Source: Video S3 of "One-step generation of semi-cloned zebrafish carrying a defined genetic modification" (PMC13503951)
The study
The authors inject single cells taken from haploid zebrafish blastula embryos into zebrafish oocytes, using the cell in place of sperm, and test how the cell-cycle stage of the injected cell affects the reconstructed embryos.

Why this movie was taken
To choose donor cells at a known stage of mitosis, blastula cells were synchronized in M phase with nocodazole, a drug that depolymerizes microtubules, and then released from the block. The movie shows dissociated, synchronized cells after release. They are probably from parthenogenetic haploid embryos, the authors' usual donor source, but the caption does not say so. It is a single-panel transmitted-light view with no fluorescent marker visible; the purple-grey tint is the background. The printed clock reads 0 min in the first frame and 25 min in the last; 0 min is presumably the time of release. Scale bar 50 µm. It is unsure whether the same field is followed throughout or whether separate fields or clips are joined.

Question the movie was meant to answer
How do the shape, grouping and division state of the cells change, if at all, with time after release?

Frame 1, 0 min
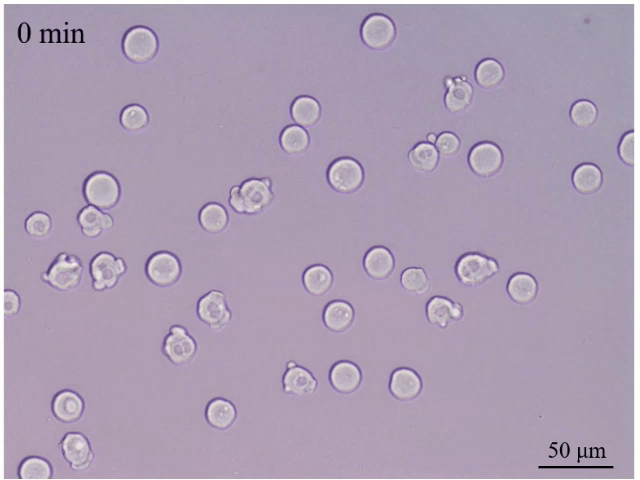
These are blastomeres, the embryonic cells of a zebrafish blastula, separated from their neighbours so that each must divide alone. In a cycling blastomere the nuclear envelope breaks down, microtubules build a spindle that pulls the chromatids apart, and an actomyosin ring then splits the cell. Nocodazole removes the microtubules, so cells can enter mitosis but cannot segregate chromosomes. Washing it out should let tubulin repolymerize and spindles form, and the movie asks whether the cells then divide together, which would make their stage predictable for use as donors.

At 0 min, most cells are single, smooth spheres about 18–25 µm across, many with no discernible nucleus. That fits mitotic arrest, with the nuclear envelope gone and a tense cortex holding the cell round, although without a DNA marker it is not proof. No cell shows a clear cleavage furrow; the few touching pairs could be chance neighbours or earlier sisters.

Synchrony looks incomplete. Roughly a third of the cells bleb, and several of these contain round, nucleus-like bodies, two in one cell. These are probably in interphase, having escaped arrest or slipped out of mitosis without segregating their chromosomes, though damage from dissociation or the drug could also cause blebbing. At least one smooth cell also shows a nucleus-like disc.

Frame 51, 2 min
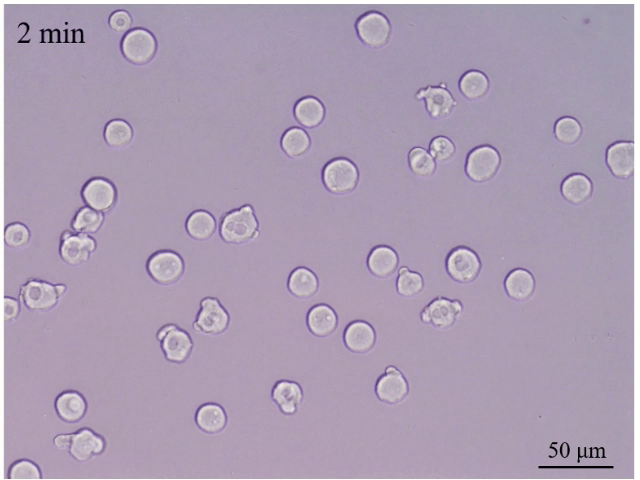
The cells have not begun dividing; over these two minutes it is the cortex that is active. The same cells can be followed, and the blebbing ones change outline from minute to minute, with blebs disappearing in one place and appearing in another. A bleb forms when membrane detaches from the actomyosin cortex and cytoplasmic pressure pushes it out; actin then probably reassembles beneath it and myosin pulls it back. Such cycling argues against blebbing simply marking dying cells. Dissociated fish blastomeres are known to bleb, and RhoA activation after microtubule loss could add contractility here.

The two shapes are also interchangeable: a nearly smooth cell low in the field becomes angular and then carries a bleb, while a blebbing cell right of centre, with nucleus-like bodies inside, loses its blebs and rounds up. Outline alone is therefore a weaker guide to cell-cycle stage than I suggested.

Most smooth cells stay round and unfurrowed, consistent with spindles still reassembling, though none can be seen. Their shifting spacing probably reflects drift of poorly attached cells.

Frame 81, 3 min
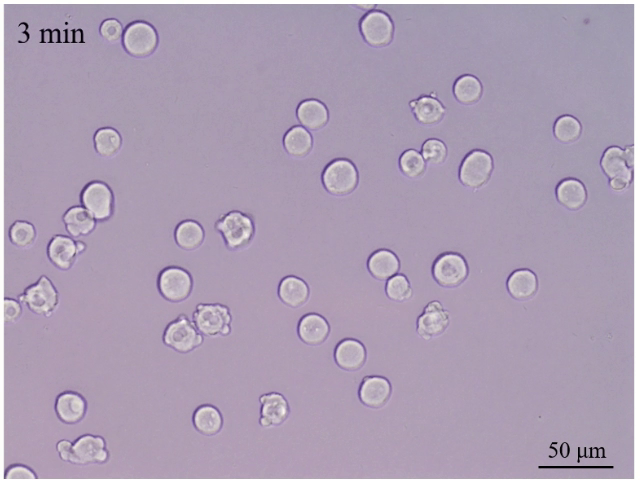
The blastomeres still show no clear cleavage furrow, and the main activity remains cortical remodelling. In the minute since the last frame, the cell low in the field withdraws its prominent bleb and becomes nearly round, while the cell next to a smooth sphere right of centre also rounds up. Others, including two that now touch, redistribute small blebs around their edges. Turnover within about a minute fits bleb expansion followed by actomyosin-driven retraction. Nucleus-like bodies remain visible in several blebbing cells, so those are probably still in interphase.

Two changes deserve following. The large smooth cell at the top of the left-hand cluster has become oval. Anaphase elongation, as a rebuilt spindle pushes its poles apart, is possible, but so is deformation against its neighbour. A cell cut by the right edge turns from smooth to lobed, which could be blebbing, an early division or another cell moving in. Neither establishes that mitosis has resumed; most smooth cells remain round.

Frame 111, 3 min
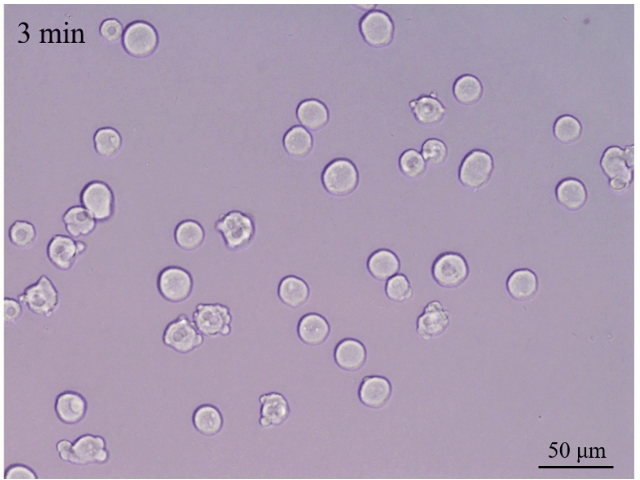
The blastomeres show no change here. The clock still reads 3 min and every bleb keeps its exact outline, even in cells that reshaped markedly over the preceding minute. This is almost certainly the same recorded moment held on screen, so the stillness should not be read as a pause in cortical contractility or as renewed mitotic arrest.

It also limits what we can say about rates. If the cells are sampled about once a minute, a bleb that expands and retracts between samples would be missed; in other cell types a full cycle often takes about one to two minutes. My earlier estimate of turnover "within about a minute" is therefore only an upper bound for the changes seen. The oval cell in the left-hand cluster and the lobed cell at the right edge remain unresolved, and no cell has a clear cleavage furrow.

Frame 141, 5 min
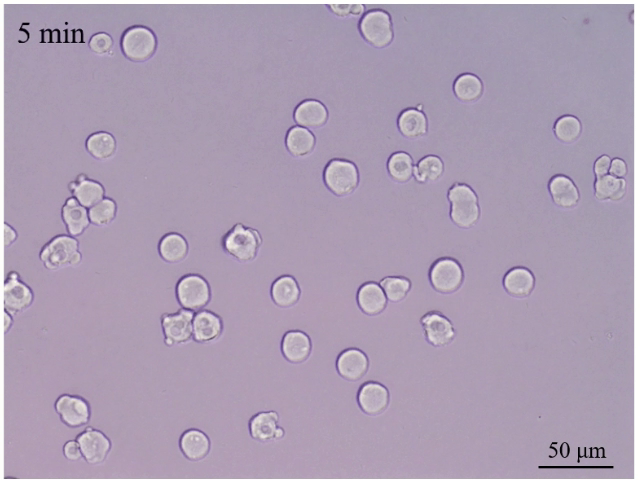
The first blastomeres are now dividing. The oval cell in the left-hand cluster pinches in at its middle by 4 min and by 5 min has become two similar-sized rounded cells, so its earlier elongation was probably anaphase rather than squeezing by its neighbour. A second cell, right of centre, follows about a minute behind: it was already oval at 3 min, lengthens, and has a clear waist by 5 min. Furrows are normally placed by spindle microtubules, so tubulin has probably repolymerized in these cells, though equal chromosome segregation remains unproven. The upper daughter blebs on its outer side, perhaps venting cortical pressure as the ring contracts.

Another blastomere seems to be entering mitosis instead. Below the waisted cell, the one that lost its blebs by 2 min still held nucleus-like bodies at 3 min; they fade at 4 min and are gone at 5 min, leaving a uniform sphere. Nuclear envelope breakdown is the likely reason, so not every round cell was arrested at release.

More cells may divide next: one near the right edge turns oval, and the large one at the top edge becomes slightly indented. The lobed cell at the right edge is now three parts with sharp boundaries, which could be an early irregular division or blebs. Other cells with nucleus-like bodies keep remodelling without dividing.

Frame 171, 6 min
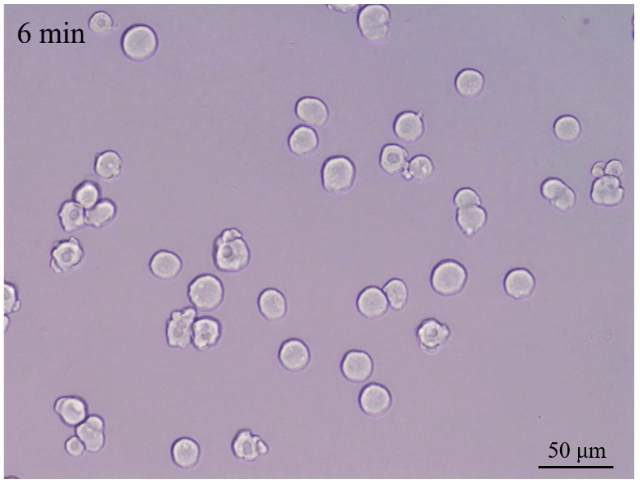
More blastomeres are entering cytokinesis, a few at a time. The cell right of centre that had a waist at 5 min now has a deep furrow between two rounded halves. The lower half is larger and drawn into a point at its far end, perhaps cortical pressure escaping at the pole as the actomyosin ring tightens. The oval cell near the right edge has gone from almost unfurrowed to clearly two-lobed within this minute, and the top-edge cell's shallow dent is now a cleft, deeper on one side. Their earlier lengthening therefore probably was anaphase, and these furrows deepen within a minute or two.

A second blastomere seems to enter mitosis. Further up the field, a cell that blebbed around an obvious nucleus-like disc until 4 min withdrew most blebs by 5 min, and at 6 min it is a smooth sphere whose disc has almost disappeared. Nuclear envelope breakdown with mitotic rounding fits; blebs are known to be rare in early mitosis of other cells (PMC7423972).

In the left-hand cluster, the upper daughter has lost its blebs and rounded up, so that blebbing was transient. Most smooth cells remain unfurrowed. Other cells with nucleus-like bodies only reshape, and a creased, two-lobed one at lower left could be dividing or blebbing. The irregular group at the right edge, one large creased part with two small ones, is still ambiguous.

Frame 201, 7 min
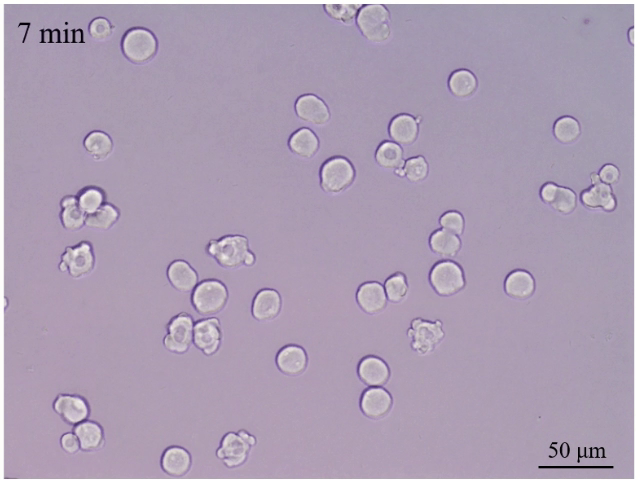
The blastomeres still leave mitosis in a stagger, but furrow-like shapes prove less reliable than I suggested. The dividing cell right of centre keeps its deep furrow. Its lower half loses its pointed end and rounds up, which fits transient pressure release at the pole. In the left-hand cluster, the upper daughter stays in contact with its sister and appears to ride up over the group, so the two remain neighbours after cleavage; whether a bridge still joins them cannot be seen.

Other cases weaken. The creased cell at lower left is now round, so that crease was probably blebbing. The top-edge cell's cleft is much fainter, so I called cytokinesis there too early; furrow regression, rotation or bleb retraction could explain it. The two-lobed cell near the right edge now looks unequal. By contrast, in the irregular right-edge group, the large part and one small round part now both contain nucleus-like discs, which favours an earlier, irregular division over blebbing.

A few smooth cells have become more oval, possibly entering anaphase, while two round ones now touch through drift, not division. The cell that lost its nucleus-like disc at 6 min stays round and featureless, but several others that still have nuclei bleb more strongly.

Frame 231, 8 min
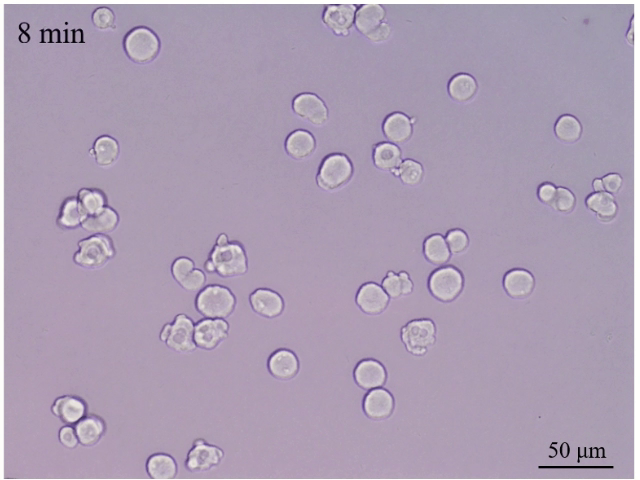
More blastomeres are cleaving, and their furrows often start on one side. The smooth oval cell touching the large round one left of centre was unfurrowed at 7 min; by 8 min a deep notch cuts into one side while the opposite edge is barely indented. An oval cell above centre has turned kidney-shaped, probably an earlier stage of the same process. Actomyosin may contract first where the spindle lies closest to the cortex, though a tilted view could exaggerate the asymmetry.

The top-edge cell's cleft is distinct again, so rotation or temporary shallowing explains its fading at 7 min better than failed cytokinesis. The two-lobed cell near the right edge has pinched into two unequal rounded parts, and the halves right of centre now meet at a narrow contact, both consistent with late ingression. Whether each half received a full chromosome set is not visible.

Many smooth cells remain round, and nucleus-bearing cells still only bleb, so release looks only partly synchronous.

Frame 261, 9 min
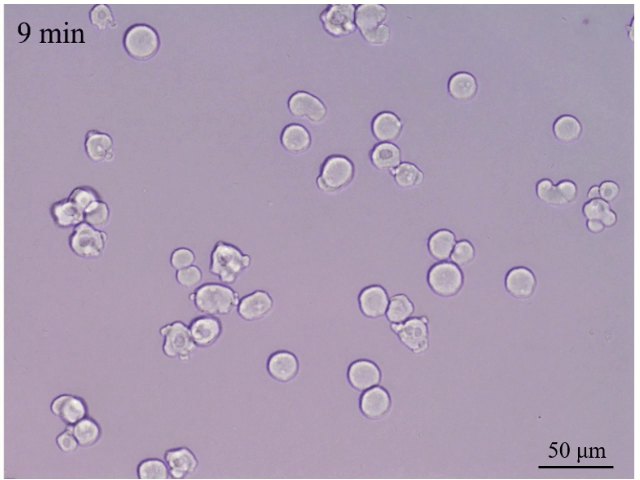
The blastomeres continue to leave mitosis one by one, and one now completes the sequence quickly. The cell left of centre that was deeply notched on one side has become two similar-sized round cells with a narrow contact. It was unfurrowed at 7 min, so its ring ingressed within about two minutes, and the one-sided start did not prevent a nearly equal split.

The large round cell beside it has lengthened and pushed out small blebs at both ends. This pattern suggests anaphase: a rebuilt spindle probably elongates the cell while contractility gathers at the equator and the relaxed poles give way. It has no clear furrow yet.

Other furrows progress less plainly. The kidney-shaped cell above centre has barely deepened its indentation, and the two-lobed cell near the right edge now shows a broad connection, so I overstated its separation at 8 min; rotation or partial regression could explain this. Nucleus-bearing cells still bleb, and many smooth cells stay round.

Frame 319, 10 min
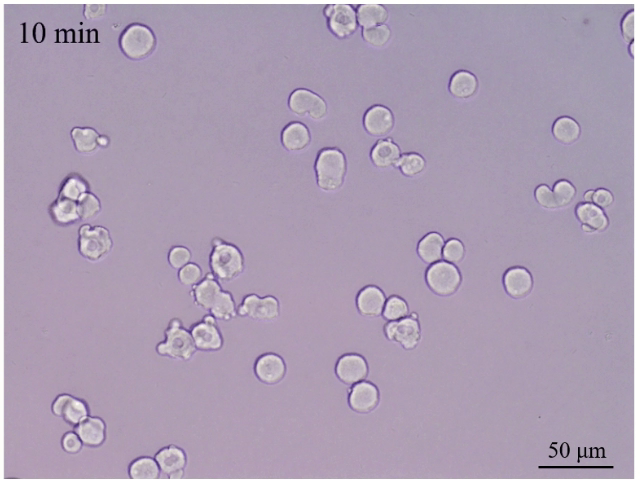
The blastomeres' staggered exit from mitosis continues, and the clearest step supports an earlier guess. The large cell left of centre that had blebs at both ends now has a waist, with blebs still crowding its two ends. That fits anaphase followed by cytokinesis: an equatorial actomyosin ring raises pressure, which the weaker polar cortex probably releases as blebs. The oval cell beside it has become indented and blebs at one end, so it may be following, although blebbing alone could look similar. Above it, nearer the centre, another smooth cell has lengthened without furrowing and is probably in anaphase.

The top-edge cell now shows two rounded halves with a distinct boundary, so its division seems nearly complete. The two-lobed cell near the right edge has a sharper cleft, whereas the kidney-shaped cell changes little, so ingression rates differ. In the irregular right-edge group, the large part has smoothed into an oval, so its creases were probably blebs, but the small parts remain separate. The large part and one small part still show nucleus-like discs, so an earlier irregular division remains likely. Other nucleus-bearing cells only reshape; one loses most of its blebs.

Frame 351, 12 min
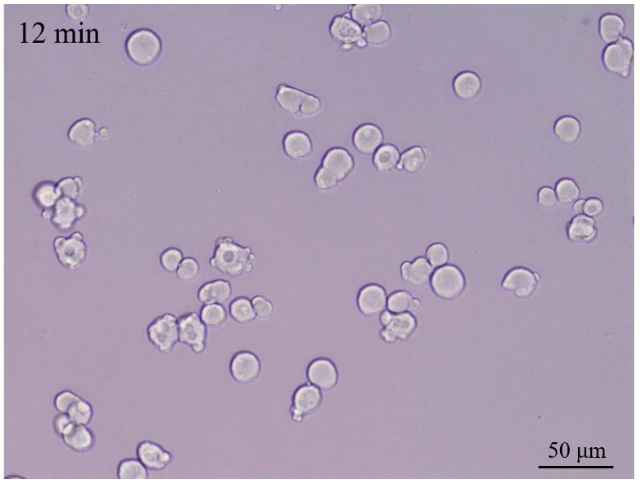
Several blastomeres finish cytokinesis in these two minutes while others start, so exit from mitosis is still spread out. Left of centre, the cell with blebs crowding its ends has split in two by 11 min, and by 12 min both daughters are almost bleb-free. This supports the view that those blebs vented pressure from the contracting ring, which would ease once it closes. Its oval neighbour also becomes two cells, as suspected, though of unequal size. Neither division leaves simple round daughters: the upper daughter of the large cell is bean-shaped, and the smaller daughter of its neighbour already has a notch of its own. Extra cortical constrictions or late blebbing could cause this.

The lengthened cell nearer the centre narrows toward one end by 11 min and is unequally two-lobed by 12 min. An off-centre spindle could cause this, but so could a large polar bleb. Near the right edge, the two-lobed cell is now two separate parts, so slow ingression or rotation explains its broad connection at 9 min better than regression. The kidney-shaped cell has stretched and its one-sided cleft has deepened.

A smooth cell further right, still round at 11 min, now has a notch and a bleb, perhaps an early furrow. The lower of the two touching spheres low in the field pushes out blebs at one end without furrowing. Several large spheres remain round, and nucleus-bearing cells still only bleb.

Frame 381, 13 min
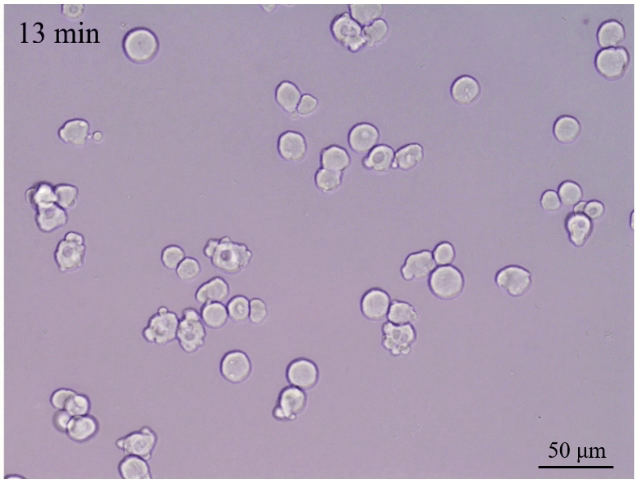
Two blastomeres advance through cytokinesis this minute, and both show that division symmetry is hard to judge while the ring is still closing. The stretched, kidney-shaped cell above centre is now a larger oval and a smaller round part meeting at a narrow contact. Its one-sided furrow therefore did cut through, after several minutes of slow ingression. The lobed cell just below it, nearer the centre, now has two nearly equal halves, so the inequality I noted at 12 min was probably temporary. Cytoplasm flowing between the halves before closure, or rotation, explains this better than an off-centre spindle.

The notched cell further right has lost its bleb and its notch is shallower, which weakens the case for an early furrow. Left of centre, one recent daughter contains a faint central body, possibly a re-forming nucleus, though this needs a DNA marker. Nucleus-bearing cells keep exchanging blebs without dividing, and several large spheres remain round, so the response is still incomplete.

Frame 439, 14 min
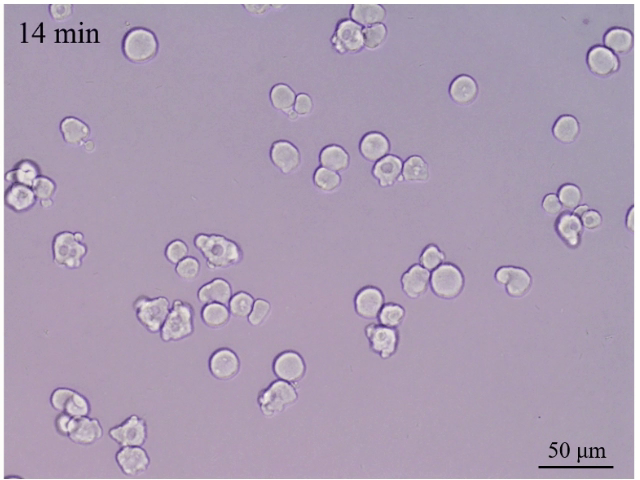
The blastomeres add one likely new division this minute, while several other cells become more active at the cortex. The notched cell at far right is now bean-shaped, with a deep one-sided cleft. I doubted its furrow too soon at 13 min: the notch has persisted and deepened where a bleb would probably have retracted, so an asymmetric actomyosin ring is now the better explanation, although the cell has not split.

The two latest divisions look nearly complete. Their parts have rounded up with a sharper boundary between them, equal in the pair nearer the centre and still unequal in the pair above it.

Some smooth cells now become irregular: one above centre draws out a blunt point, and two at lower left turn lumpy. The strongest change is low in the field, where the cell below a large sphere, round until 11 min, is now lumpy over much of its surface, with blebs concentrated at one end and no equatorial furrow. These could be polar blebs of anaphase or interphase-like blebbing. The recent daughter left of centre keeps its faint central body, modestly favouring nuclear re-formation. Several large spheres remain unfurrowed.

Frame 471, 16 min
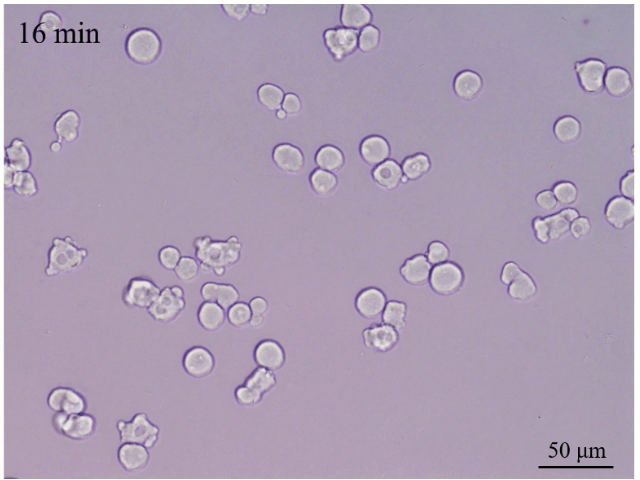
The blastomeres' late cleavages are slow and uneven. The bean-shaped cell at far right now has two unequal lobes, the smaller one set off by a clear crease, but they still join broadly. Its one-sided cleft has therefore persisted and advanced, which favours a contracting ring over a retracting bleb, although separation is not yet shown. Left of centre, the smaller daughter that was notched at 12 min is now two round parts, and the bean-shaped daughter nearby has become a dumbbell. No nuclear re-formation is seen in either beforehand, so a second furrow within the same mitotic exit, perhaps on a multipolar spindle, fits better than a second cell cycle; pinched-off cytoplasm is also possible.

The blunt point above centre retracted within a minute and the cell is now a smooth oval; anaphase is possible. The two lumpy cells at lower left have smoothed without a new split, so polar blebs of anaphase now look less likely there. The irregular cell below a large sphere, low in the field, has become two-lobed, which could be cleavage or a large bleb.

Nucleus-bearing cells bleb vigorously, and one at left shows two clear nucleus-like bodies without a furrow. Mitotic slippage after nocodazole is known to leave multinucleate cells, so that is a plausible origin. At least seven large spheres remain round. Two of them lost their nucleus-like bodies only at about 4 and 6 min, so they have probably been in mitosis for 10–12 min; the others may be delayed or arrested.

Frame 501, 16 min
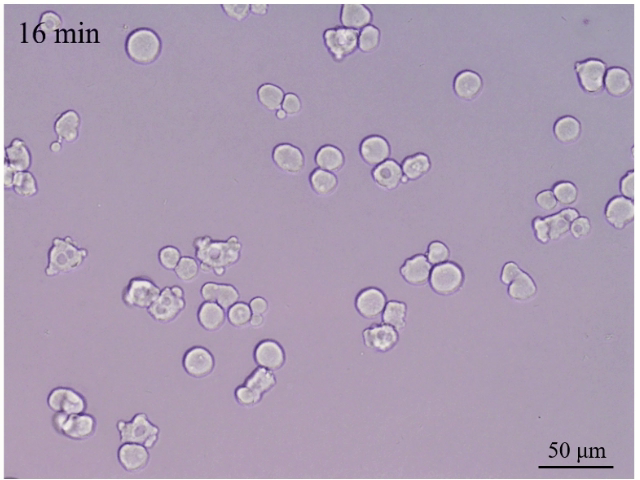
The blastomeres show no change here. The clock still reads 16 min, and even the most vigorously blebbing cells keep their exact outlines, so this is almost certainly the same recorded moment held on screen. The stillness says nothing about the pace of cortical contractility or cleavage, and the bean-shaped cell at far right and the two-lobed cell low in the field remain unresolved.

The held moment does call for more caution on two points. The two nucleus-like bodies in the blebbing cell at left would also fit a cell that separated its chromosomes but failed cytokinesis, so mitotic slippage is only one possible origin. The large round spheres are likewise not shown to be arrested: without a DNA or spindle marker, a smooth outline could also belong to a rounded interphase cell or an earlier daughter.

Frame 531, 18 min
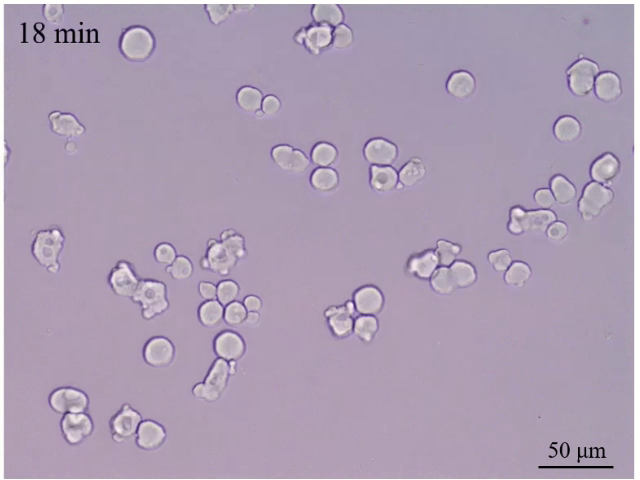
A blastomere that entered mitosis after release is now dividing. The sphere right of centre, round at 16 min, lengthens by 17 min and is two similar halves by 18 min, a sequence that fits anaphase followed by rapid ring contraction. This is the cell whose nucleus-like bodies disappeared at 4–5 min. About 13–14 min therefore separate its probable nuclear envelope breakdown from its furrow, and its lateness reflects late entry into mitosis rather than a long arrest. The smooth oval above centre, which showed no nucleus at 0 min, also becomes two-lobed by 18 min, supporting anaphase there; that one may be a delayed arrested cell.

Slower cleavages finish: the bean-shaped cell at far right separates into unequal parts, the smaller one blebbing. In the left-of-centre cluster, the dumbbell also becomes two cells. It was itself a daughter of the large cell that split by 11 min, so that mother has now given three parts, as has its neighbour. This fits multipolar or otherwise irregular cleavage.

By contrast, the two-lobed cell low in the field stretches into an elongated body with end blebs and no furrow, so blebbing now explains it better than cleavage. The cell with two nucleus-like bodies still only reshapes. Several large spheres remain round, so division is still asynchronous.

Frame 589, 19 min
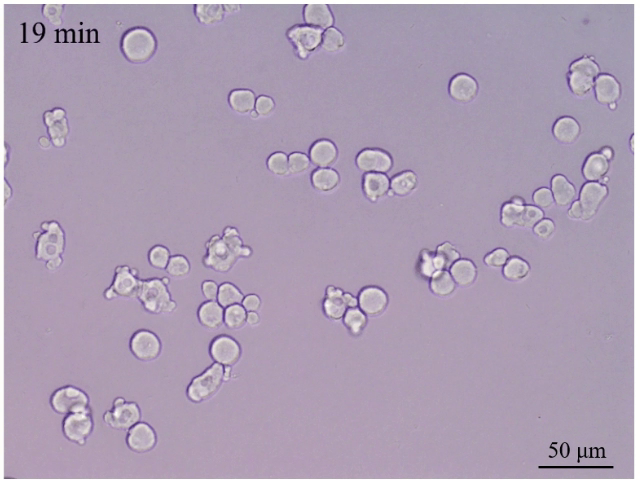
The two blastomeres that began cleaving late now finish quickly. The smooth oval above centre, two-lobed at 18 min, is now two similar round cells joined at a narrow contact, and the halves right of centre have rounded up with a sharper boundary. Their lateness therefore did not noticeably slow their furrows. It need not have one cause: the oval may have been slow to rebuild a spindle or satisfy its checkpoint, whereas the other entered mitosis only after release.

Another smooth cell above centre, resting on a nucleus-bearing cell, has lengthened and shows a slight indentation; it is probably in anaphase. It too held a nucleus-like disc until about 5 min and then rounded up, so mitotic entry and anaphase are again about 13 min apart. A cell in the upper-right pair has acquired a crease and small blebs, which could be cleavage or blebbing.

Elsewhere contractility only reshapes cells. The elongated body low in the field has lost its prominent end bleb, and dark nucleus-like bodies are now visible in it, although it was a featureless sphere at 11 min; it has probably returned to interphase without dividing. At lower left, a notched cell has rounded up, and the cell touching it, two-lobed for several minutes, now has a single outline, so its furrow may have regressed or one half may lie beneath the other. The cell with two nucleus-like bodies still blebs without dividing, and about six large spheres remain round.

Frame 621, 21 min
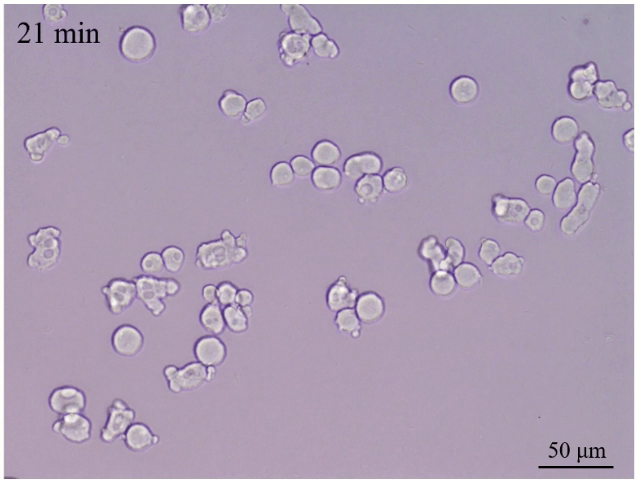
Cortical contractility now spreads to blastomeres that have already divided, while only one new cleavage is clear. The group left of centre, six parts descended from only two mother cells and mostly smooth at 19 min, turns angular by 20 min and lumpy by 21 min, and the unequal pair further up also loses its round outlines. Both cells of the small pair beside the blebbing nucleus-bearing cells now contain faint discs, probably re-forming nuclei, and dark spots appear in the two largest members of the six-part group. Together these changes fit entry into interphase, with the mitotic cortex relaxing, though neither is proof without a DNA marker.

The smooth cell above centre that I suspected of anaphase is clearly two-lobed at 20 min, supporting cleavage, but at 21 min it is a curved body with a one-sided cleft, so separation is incomplete or seen obliquely.

Near the right edge, two cells stretch into long bodies without splitting, more like polarized blebbing than anaphase. The creased cell in the upper-right pair stays ambiguous. Six large spheres still remain round and are delayed, arrested or not in mitosis.

